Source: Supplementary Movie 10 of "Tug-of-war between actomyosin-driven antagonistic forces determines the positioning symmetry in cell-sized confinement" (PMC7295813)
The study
The authors enclose actin-intact, metaphase Xenopus laevis egg extract in water-in-oil droplets as a cell-free model of cytoplasm. They ask how actomyosin in the bulk and at the boundary influences where a nucleus-like body sits. Nocodazole is added to remove microtubules. There is no real nucleus: the "cluster" is an aggregate of organelles and other cytoplasmic material.

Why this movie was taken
It is one of the examples of how clusters behave after they have formed. One droplet, flattened between PDMS-coated glass in a 60 µm high chamber, is shown in two panels. Left, yellow: fluorescence, taken to be TMR-LifeAct, which labels actin filaments (the movie's caption does not name the marker). Right: bright-field view of the same droplet, where the cluster is the dark granular body. The printed clock (min:s) runs from 3:00 to 6:00 over 61 frames, about 3 s apart. Scale bars 100 µm.

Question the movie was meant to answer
Does the position of the cluster within the droplet change over time, and if so how, and what does the actin signal do meanwhile?

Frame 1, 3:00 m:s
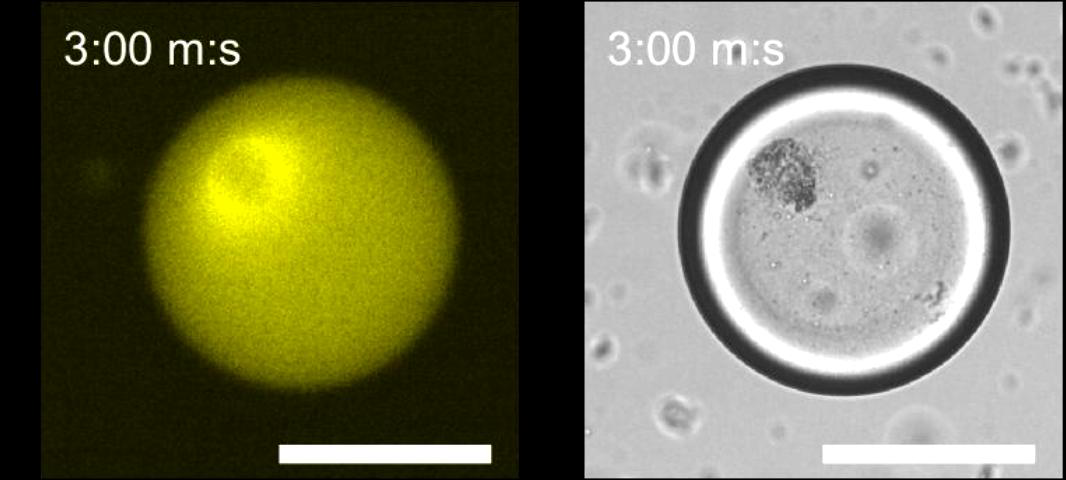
The droplet is a cell-sized parcel of cytoplasm, about 145 µm across, in which actomyosin must generate any directed force, because nocodazole has removed the microtubules. In extracts like this one, actin filaments assemble throughout the bulk, myosin II contracts the network, and the contracting gel drags organelles and debris inward until they pack into a cluster, while filament turnover replenishes the network. In other work, an off-centre cluster is pushed back to the middle because the network converging on it is lopsided and its drag against the cytosol no longer balances, whereas attachment to the boundary pulls it outward (PMC7173961). Actin waves travelling inward from the boundary can also favour centring, and contractile bridges to the boundary oppose it (PMC13639344). The movie tests how these influences play out on a cluster that already exists.

At 3:00 the cluster is a compact granular body, elongated to roughly 36 by 25 µm, lying clearly off-centre, about halfway from the middle to the edge, with its outer side close to the boundary. LifeAct is brightest in a halo around it and dimmer at its core, so actin is concentrated around the packed organelles, probably as gel accumulated by contraction. The signal falls off gradually into the bulk, and no distinct cortex or actin bridge to the boundary is resolved. A small separate aggregate remains near the opposite edge. One frame cannot show whether the cluster is moving or held there.

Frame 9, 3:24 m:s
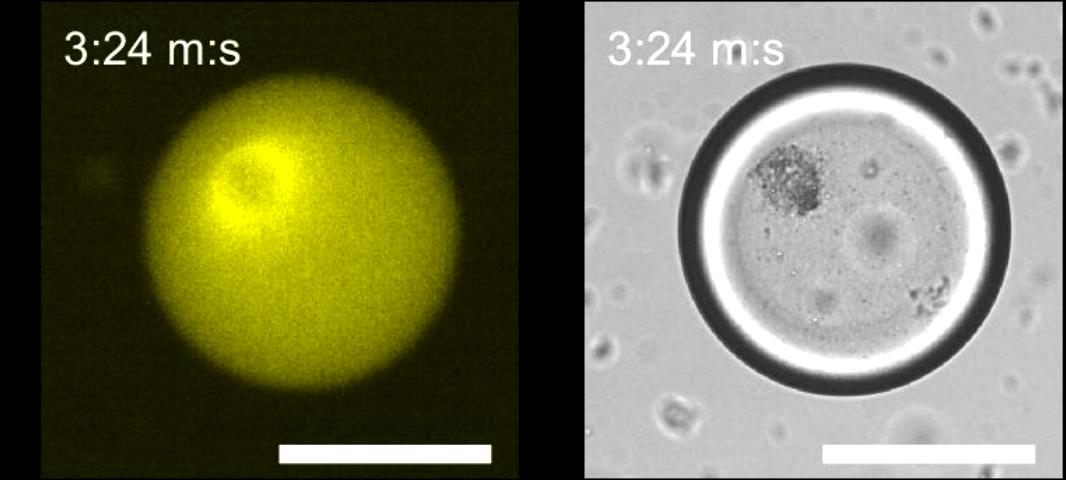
The cluster is moving inward from the outset, by roughly 3 µm in 24 s, and is still well off-centre. The halo's dim core moves the same way, so the organelle mass and its surrounding actin travel together, and the outline of the droplet hardly moves. The granular body stays elongated, with part of its outer side still reaching toward the near boundary. LifeAct remains stronger on the flanks and the side facing the droplet's interior than on the side facing the near boundary, with no bridge visible there.

Around it the cytoplasm is contracting: fine granules across the interior stream toward the cluster at roughly 14 µm/min, about twice the cluster's own speed. They converge on the cluster more than on the droplet's middle, and the small aggregate at the opposite edge loosens and spreads slightly inward too. Such convergence argues against drift of the whole droplet and fits a contracting bulk network carrying material in. The cluster itself probably moves inward because more network converges on its interior side than on the side near the boundary, though myosin is not imaged.

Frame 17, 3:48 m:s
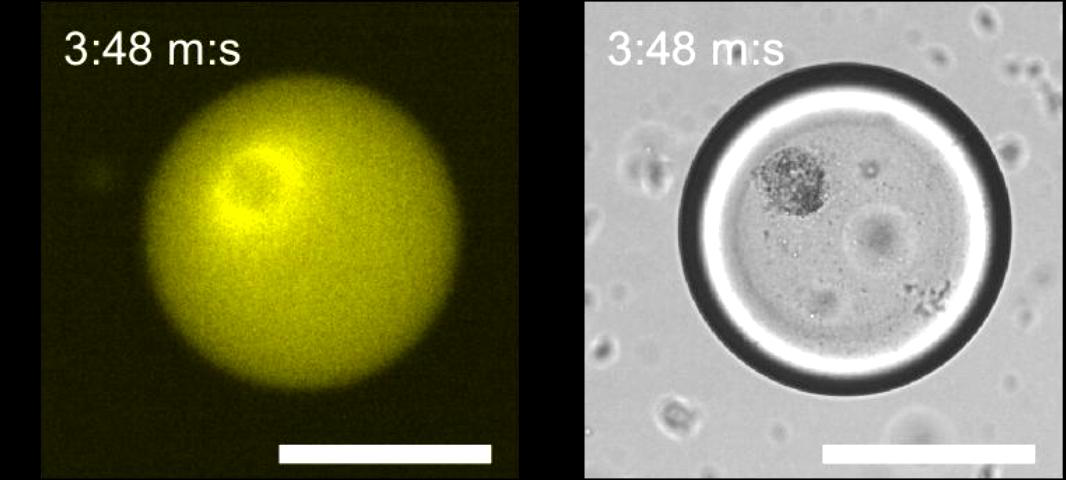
The cluster keeps creeping inward, by only about 2–3 µm in 24 s, if anything a little slower than before, and remains far off-centre. Fine granules meanwhile still stream toward it at about 15 µm/min, so the surrounding network is contracting much faster than the cluster advances. The net force on the cluster is therefore probably a small imbalance between pulls from different sides, or is resisted by drag and residual links to the near boundary.

The granular body becomes more nearly circular, with a few granules still trailing toward that boundary. Its LifeAct halo now reads as a clearer ring around a dim core, mainly because the core is losing signal, and is still weaker on the outer side. This suggests the organelles are packing into a rounder mass with actin gel around it, although the dim core could partly reflect dense organelles excluding or masking the probe.

The small aggregate opposite stretches into a looser string of granules. Its inner end advances about 3 µm early in the interval and then stalls, while its outer end stays near the edge. That fits an inward-flowing network pulling on partly held material.

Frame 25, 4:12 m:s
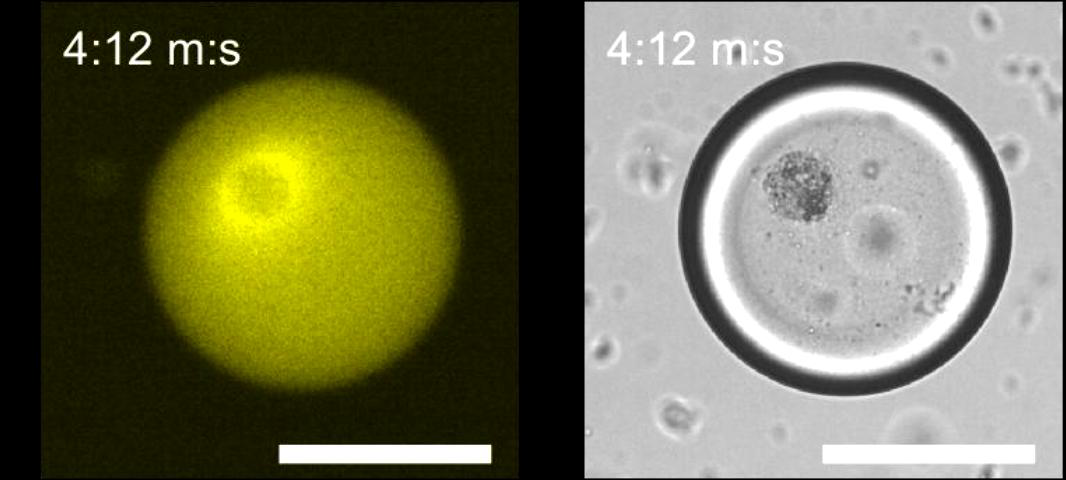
The cluster keeps centring slowly, moving another roughly 3 µm toward the middle of the droplet in 24 s in small steps, with no sudden jump. The LifeAct ring and its dim core travel with it while the droplet outline stays nearly fixed, and fine granules in the interior keep streaming toward it at about 15 µm/min.

The cluster's outer side rounds up as it parts from the granules that trailed toward the near boundary: some join the body, and a few are left behind close to the edge. The LifeAct ring is also more nearly closed there, though still weakest on that side. Contractile actin gel probably now surrounds the organelles more evenly, and any residual hold on the near boundary may be weakening. However, the cluster does not jump forward as the trailing granules separate, so they need not have been a load-bearing link.

The small aggregate opposite stays dispersed near its edge without further inward travel, as if held there. One dark granule comes into view between the middle and the far rim and moves about 10 µm outward, against the general stream. Not all material is therefore coupled to the contracting network; this granule probably rides cytosol returning toward the boundary, perhaps at another depth.

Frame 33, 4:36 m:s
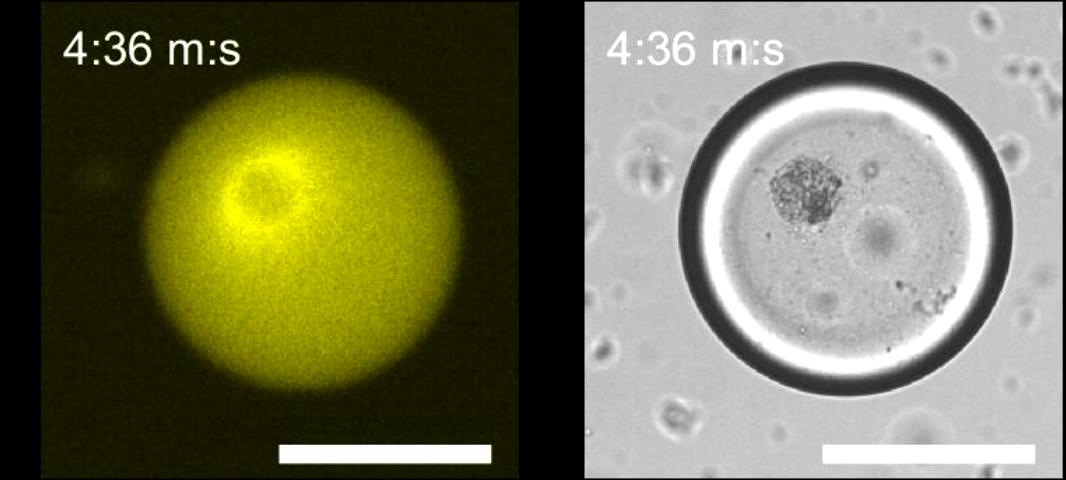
The cluster continues to centre at its slow pace, moving about 3 µm in small steps. It now sits roughly a third of the way from the middle of the droplet to its boundary, and its body has become almost circular. Its LifeAct ring and dim core move with it, so the cluster and surrounding gel still behave as one body. The actin is becoming more even: the interior-facing side dims slightly while the outer side brightens, partly because the cluster is leaving the thinner edge of the droplet. A few granules on its outer side stay put as it withdraws, which suggests they are not firmly tied to it.

Most fine granules still stream toward the cluster at about 14 µm/min, but individual particles vary. At the opposite aggregate, one granule moves several micrometres inward during the first half of the interval and then stalls, while the rest stay near the edge. The dark granule seen earlier travels roughly another 12 µm outward and reaches the rim. Such exceptions suggest that some particles are held at the boundary and others escape the contracting network, probably riding a return flow of cytosol that is not imaged.

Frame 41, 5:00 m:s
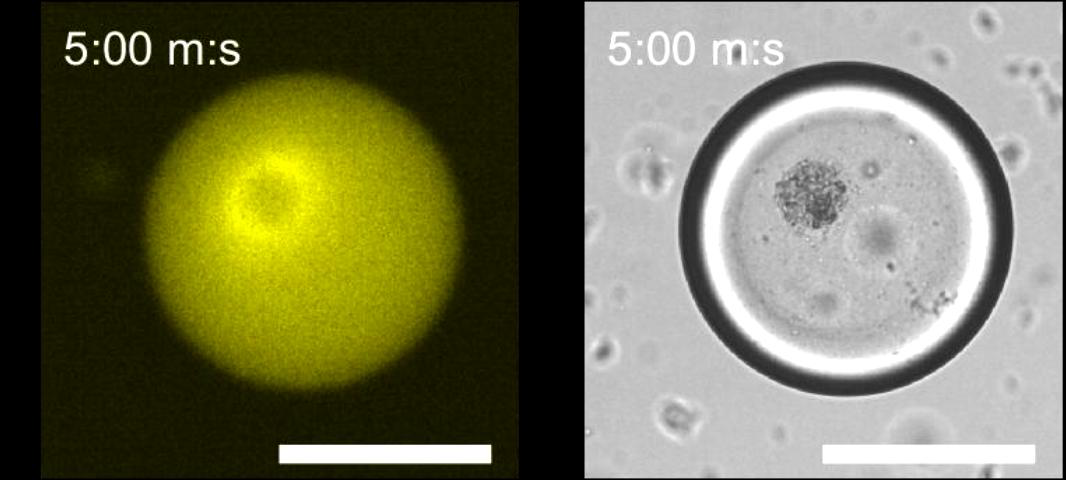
The cluster keeps centring at the same slow rate, moving about 3 µm and leaving its centre roughly 23 µm from the middle of the droplet. Its LifeAct ring and dim core move with it while losing a little signal, so the inward motion does not need a build-up of actin around the cluster. The organelle mass is now nearly circular, and the dense patch that once protruded on its inner side lies within its outline, suggesting that its contents have rearranged.

Inward transport is plain in single particles as well as in the fine stream. A refractile granule leaves the rim and moves in by about 8 µm, and a dark granule on the far side of the interior advances about 9 µm toward the cluster, both far faster than the cluster itself. The granule that left the opposite aggregate also travels about 9 µm broadly toward the cluster, mostly in the middle of the interval, then slows, while the rest of the aggregate stays near the edge. Its intermittent motion fits a particle that is caught by the contracting network and then slips or is held. The granule near the rim does not continue outward and fades from view.

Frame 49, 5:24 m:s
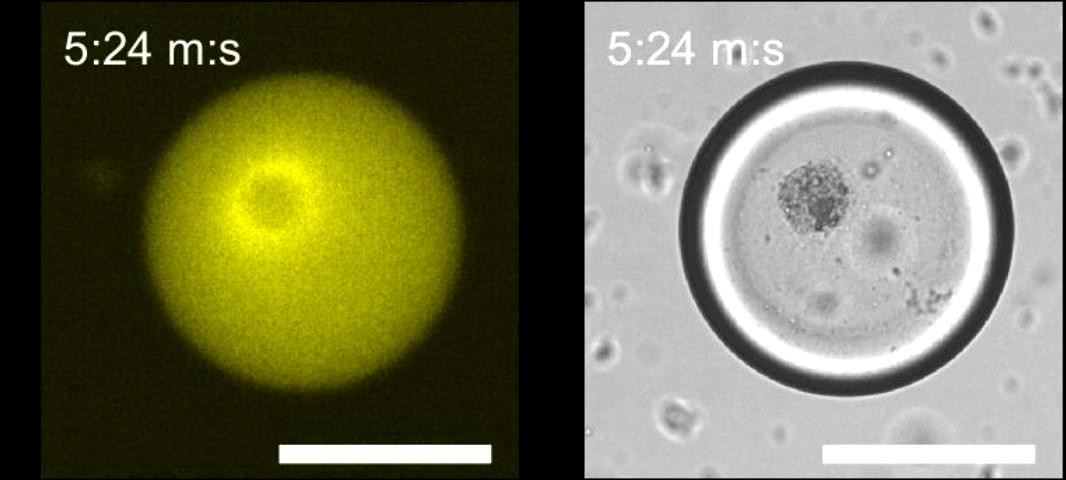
The cluster is still centring but has slowed, moving only about 2 µm and leaving its centre roughly 21–22 µm from the middle of the droplet. Contraction around it has not visibly weakened, because fine granules still stream inward at about 14 µm/min. A slower cluster in an undiminished inflow is what a more even pull would produce as it nears the centre, although one short step is weak evidence. The LifeAct ring and dim core stay with the organelle mass. The interior side and flanks of the ring continue a slow decline in signal that the bulk does not share, so actin there is probably thinning or spreading more evenly rather than building up.

Larger particles show the same inward transport. A refractile granule travels about 12 µm inward, almost straight toward the cluster, and the dark granule on the far side of the interior advances about 9 µm; both are probably carried by the contracting network. Meanwhile the granule that had left the opposite aggregate drifts about 3 µm back outward, perhaps by slipping or elastic recoil, so coupling to the gel is not the same for every particle.

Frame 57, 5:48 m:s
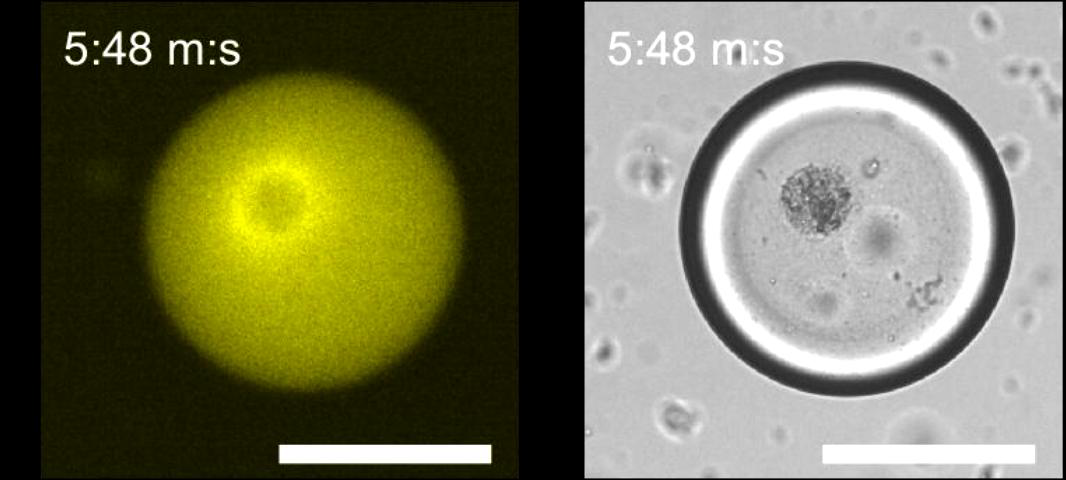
The cluster is still centring slowly, moving only 1–1.5 µm and leaving its centre roughly 20 µm from the middle of the droplet. This second short step makes the slowing convincing. It is not a failure of contraction, because fine granules still stream toward the cluster at about 17 µm/min, no slower than before. The pulls on its different sides are probably becoming more nearly equal, although rising drag is also possible. The LifeAct ring and its dim core follow the organelle mass without brightening or breaking up. A turnover balance, with new filaments replacing those drawn in and disassembled, would explain such a persistent ring, though turnover is not measured here.

The refractile granule advances about another 9 µm toward the cluster and begins to pass across a ring-shaped particle that stays fixed, probably at another depth. The dark granule on the far side keeps coming in, by about 10 µm. At the opposite edge, the small aggregate now starts to come away from the rim, its outer granules folding inward by a few micrometres, as if a hold on the boundary were giving way. The granule that had left it slips another 2 µm outward, so coupling to the gel remains uneven.

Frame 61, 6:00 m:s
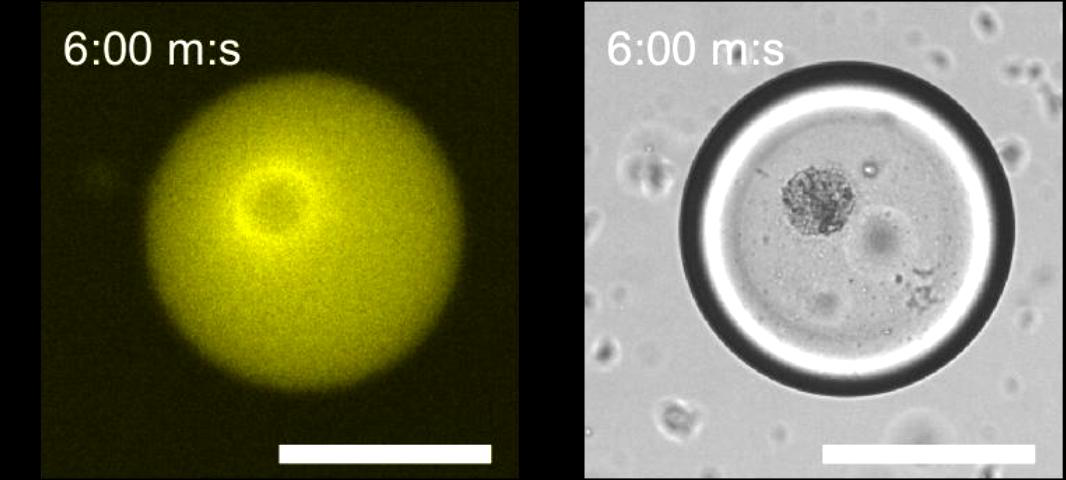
The cluster is still creeping toward the middle as the movie ends, moving about 1 µm in this shorter 12 s interval, roughly the pace of the last two steps. Its centre remains about 18–20 µm from the droplet's middle, so centring is incomplete, and the movie cannot show whether it would finish or settle there. The LifeAct ring travels with the organelle mass, now more even all round than at the start and with a darker core.

The contracting cytoplasm around it is still active. The refractile granule passes across the fixed ring-shaped particle and continues about 4 µm toward the cluster, so it was not caught there, and the dark granule on the far side advances about 4–5 µm. The opposite aggregate keeps withdrawing from the rim, while its stray granule slips outward about another 1 µm.

Over three minutes the cluster has roughly halved its distance from the middle without microtubules and without a visible actin bridge to the boundary. This fits bulk actomyosin contraction centring it, with stronger inward drive on the side with more cytoplasm. The movie shows material converging on the cluster, but that it is carried by actin gel, and that the pull is lopsided, are inferred; myosin is not imaged.

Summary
This droplet is cell-free cytoplasm in which, with microtubules removed, actomyosin is the likely force generator. In such extracts, actin assembles through the bulk, myosin II contracts it, and turnover replenishes it, packing organelles into a cluster. Here the cluster already exists at 3:00, about 39 µm from the droplet's middle and close to one boundary. It moves inward without a visible jump to about 33 µm at 3:48, 26 µm at 4:36, 21–22 µm at 5:24 and 18–20 µm at 6:00. It runs at about 7–8 µm/min until 5:00 and about 4 µm/min in the last minute. Its elongated body, 36 by 25 µm at first, rounds up mainly between 3:24 and 4:36, leaving a few granules near the boundary.

Throughout, fine granules across the interior stream toward the cluster at roughly 14–19 µm/min, faster than the cluster itself and without weakening as it slows. A few particles stall or move outward. The small aggregate at the opposite edge is held near the rim until after 5:12, then draws inward by about 5 µm. The LifeAct halo becomes a more regular ring around a darker core and travels with the organelles. No actin bridge to the boundary is resolved. Bulk contraction probably drives the centring, but myosin is not imaged and network flow is inferred from the granules.

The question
Yes: the cluster moves from the periphery toward the centre, roughly halving its distance from the middle while the droplet outline stays essentially fixed. The 3:00, 4:36 and 6:00 frames show this best. The actin signal remains concentrated around the cluster and moves with it. It becomes more evenly distributed: the interior-facing side and core lose signal while the outer side gains some, and the bulk stays constant. There is no overall strengthening and no visible link to the boundary. Inward actin waves are known in such droplets (PMC13639344), but none is resolved here, whereas a companion droplet from the same study shows them clearly about every 95 s.

The movie answers clearly for direction and for actin's accompanying behaviour. It answers only partly for outcome, because centring is incomplete at 6:00. The converging granules support contraction toward the cluster, but one droplet without myosin inhibition does not establish the mechanism.

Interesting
First, the cluster's speed falls by nearly half after 5:00 although granules keep streaming in as fast as before. The restoring force may weaken as the surrounding cytoplasm becomes more symmetric; clusters displaced with magnetic beads in similar droplets also slow as they near the middle (PMC7173961). Rising drag is an alternative. Confidence is good for the slowing, moderate for the cause; tracking many droplets to the end of centring would test it.

Second, the cluster rounds and its LifeAct ring evens out while it moves. It could behave as a deformable, cohesive mass compressed by surrounding gel, perhaps after losing contact with the boundary. The rounding is clear, its cause uncertain. Organelles may mask the probe in the core, and the thinner droplet edge may dim the outer side early on. Confocal imaging with a soluble dye, and blebbistatin added after clustering, would help.

Third, some particles resist the inward stream: one granule moves outward to the rim, another stalls and slips back, and the opposite aggregate stays put for two minutes before coming away. Boundary attachment may hold material, and coupling to the gel may be intermittent. Confidence is good for the motion, low for the cause; tracking inert beads of several sizes alongside actin speckles would separate gel motion from cytosolic flow.

